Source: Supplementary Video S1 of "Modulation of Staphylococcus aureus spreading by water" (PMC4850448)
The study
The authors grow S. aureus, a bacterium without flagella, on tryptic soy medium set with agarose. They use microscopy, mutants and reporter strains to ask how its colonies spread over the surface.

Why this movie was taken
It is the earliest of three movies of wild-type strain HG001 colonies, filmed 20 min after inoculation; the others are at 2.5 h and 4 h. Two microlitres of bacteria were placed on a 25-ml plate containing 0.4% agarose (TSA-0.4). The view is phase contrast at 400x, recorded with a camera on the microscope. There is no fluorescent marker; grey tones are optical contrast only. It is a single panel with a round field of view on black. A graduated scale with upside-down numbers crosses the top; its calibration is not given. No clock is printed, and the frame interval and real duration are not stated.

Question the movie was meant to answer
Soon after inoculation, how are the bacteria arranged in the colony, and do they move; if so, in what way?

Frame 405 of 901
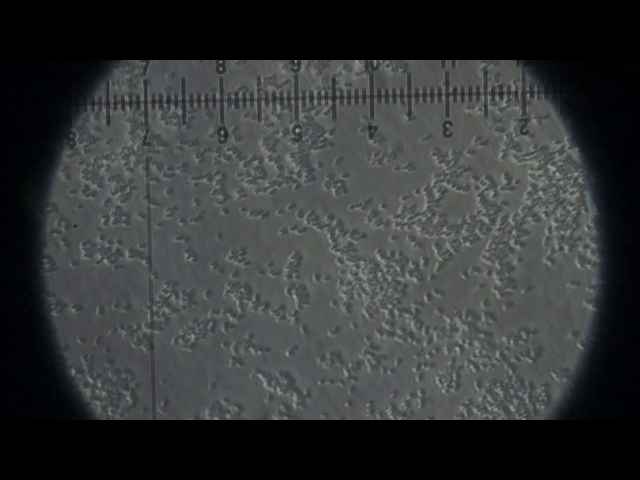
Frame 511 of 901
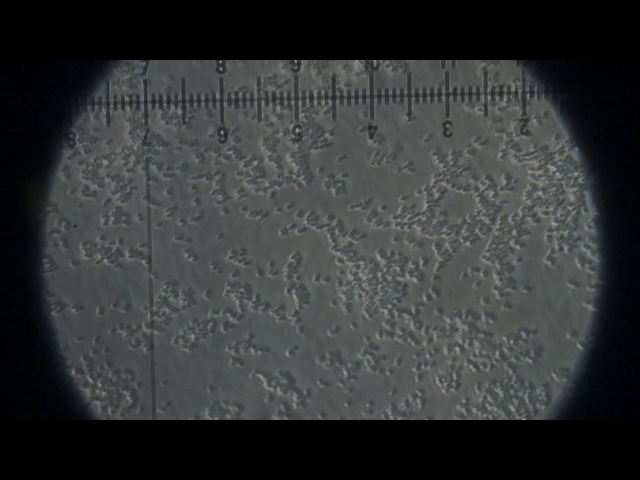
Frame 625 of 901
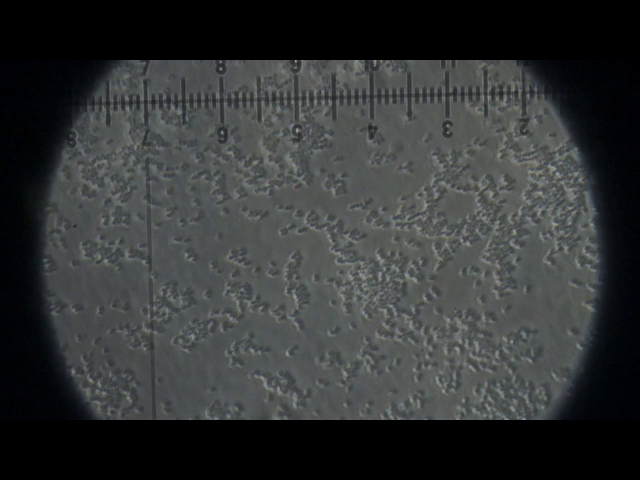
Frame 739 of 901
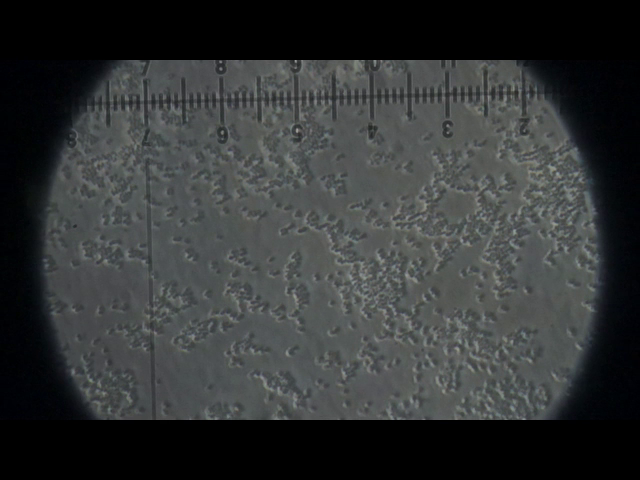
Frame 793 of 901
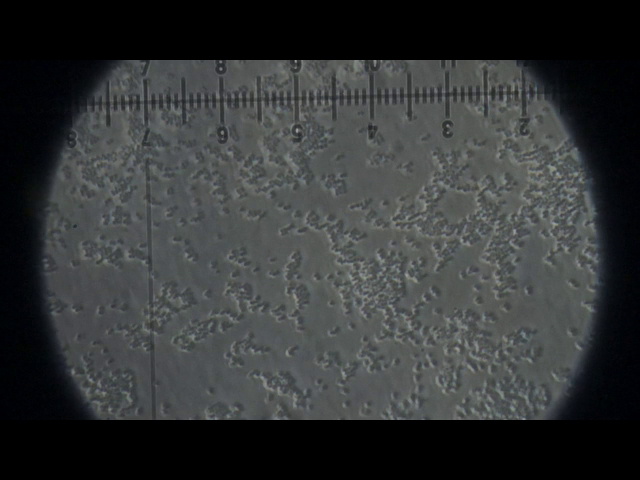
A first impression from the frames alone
A thin, nearly straight string forms between two rafts. Early on, this gap holds separate cells and pairs. From roughly frame 511 a narrow line runs toward the ring's arms, and it persists to the end while lone pairs elsewhere keep turning. Chance joining should give crooked, branched chains, so a straight, lasting line suggests a constraint. Cells may be collecting along the edge of a liquid film or a groove in the gel, or a linked chain may be pulled taut by the slow creep of one raft. Growth is unlikely if the movie runs near real time. Part of the line may be an optical edge of the liquid and not cells.

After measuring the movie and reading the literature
The "string" was a raft's edge all along
The thin straight line said to form between two clumps of bacteria is the bright rim along the lower edge of one clump; most of it is already in place in the first frame, and none of the three bodies followed in the gap joins it.

The first reader saw a thin, nearly straight line appear between a mid-field raft and a ring of Staphylococcus aureus cells, and suggested cells gathering along a liquid edge or groove, or a chain pulled taut. At full resolution the line is the lower border of the ring raft, and most of it is present in frame 1.

What speaks against this comes first. The right end of the rim, 3 of 7 bins, brightens by 4 to 10 grey levels, and a dark body leaves the rim row there near frame 800. One fit of continuity rises from 0.78 to 1.00 by frame 511 before ending at 0.90; a freer fit gives 0.88, 0.86 and 0.92, so that rise depends on the method. A straightness residual also fell, from 8.4 to 3.9 pixels, but its trace leaks through touching bodies.

The rest is against a new string. The other 4 of 7 bins change by no more than 2 grey levels. The rim keeps its height from first frame to last, with drift of 0.15 pixel or less. Its score at fixed height is 10.8, 11.9 and 11.2 at the start, near frame 511 and at the end. In the gap, 0 of 3 tracked bodies joined the rim; two shift about 4 pixels left and the single one ends farther away. A line detector scores 6.5 to 9.2 there, and 16.6 when a piece of the real rim is pasted in.

The rim looks optical. At 3 of 3 times in this movie both lone cells and rafts are bright on the south-west side and dark on the north-east. Rafts in S3 share this at 4 of 4 times, though the pattern of lone cells there is less steady. This supports oblique shading or halo but does not exclude a thin film edge. Film thickness, tension and the cause of the right-end change are untested.

I withdraw an earlier statement that raft borders generally smooth over time: only 48 of 120 border places gained continuity.

The source paper describes sparse cells in Brownian movement. All six figures were opened; none resolves such a line. Published comet tracks in agar and liquid pinned around aggregates differ in time, scale and evidence.

I conclude that the finding meets its own refutation condition: the line is already there at frame 1. It is a raft edge misread in reduced stills, and nothing new is left.

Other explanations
1) New chain bridging two rafts: about 2%. For: tidier look in stills, right-end brightening (3 of 7 bins). Against: rim in frame 1, 0 of 3 gap bodies joined, gap score far below the pasted control. 2) Chain pulled taut by raft creep: about 1%. Against: the rim does not move. Tension itself cannot be measured here. 3) Edge of a liquid film or groove shaping the border: about 10% as a contributor; needs film thickness or beads, neither recorded, so untested. Against: the rim is bright on one side only. 4) Slow focus change making the right end clearer: about 20% as a contributor. For: fine-to-coarse detail rises in the edge raft (0.71 to 0.80) and right raft (0.67 to 0.80). Against: lone cells at left stay flat (0.62 to 0.62) and 120 border places did not gain on average. The eyepiece scale (0.78-0.79) does not test sample focus. 5) A body leaving the rim row near x 452-458, uncovering it: about 40% as the cause of the right-end change; timing seen in a kymograph, cause untested. 6) Growth: not testable, no real duration.

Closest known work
Nearest opened: PMC4850448 (source; passages, supplement and all six figures): same movie, sparse cells and Brownian oscillation; raft borders not described. PMC6824842 (passages opened): liquid pinned around bacterial aggregates on drying surfaces; the nearest precedent for the film-edge rival, but other species, final-stage drying, and no film measured here. PMC4683532 (passages opened): S. aureus comets and tracks etched in agar, with phase-bright empty tracks; a straight bright feature on agar, but at 8-15 h, at larger scale, and always ending in a moving comet core, none of which is seen here. PMC5501909 (passages opened): review of staphylococcal spreading and comets; no matching line. PMC4467081 and PMC5526147: search summaries only, general phase-contrast segmentation. What is left as new: nothing.

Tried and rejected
My first draft said raft borders in general become smoother; this failed its test and is withdrawn: 47 of 120 border places gained continuity by frame 511 and 48 of 120 by the end, with the mean falling from 0.80 to 0.77. These places were selected for a high early score, so some fall is expected. The right-raft control edge did gain (0.84 to 0.91, tortuosity 1.28 to 1.12), but it is one of few. My first draft also gave gap bodies moving up to about 10 px; tracking gives about 4 px. Boundary segmentation gave a straightness residual falling from 8.4 to 3.9 px, which on its face supports the first reader; the trace leaks through bodies touching the edge, so it is not relied on. Minimum-cost tracing gave tortuosity 1.39 to 1.16 for the whole line but 1.12 to 1.23 for its right half; the route jumps in steps. No general slowing of motion was found. A dust-spot window lost contrast (9.7 to 5.0); its identity was not checked.

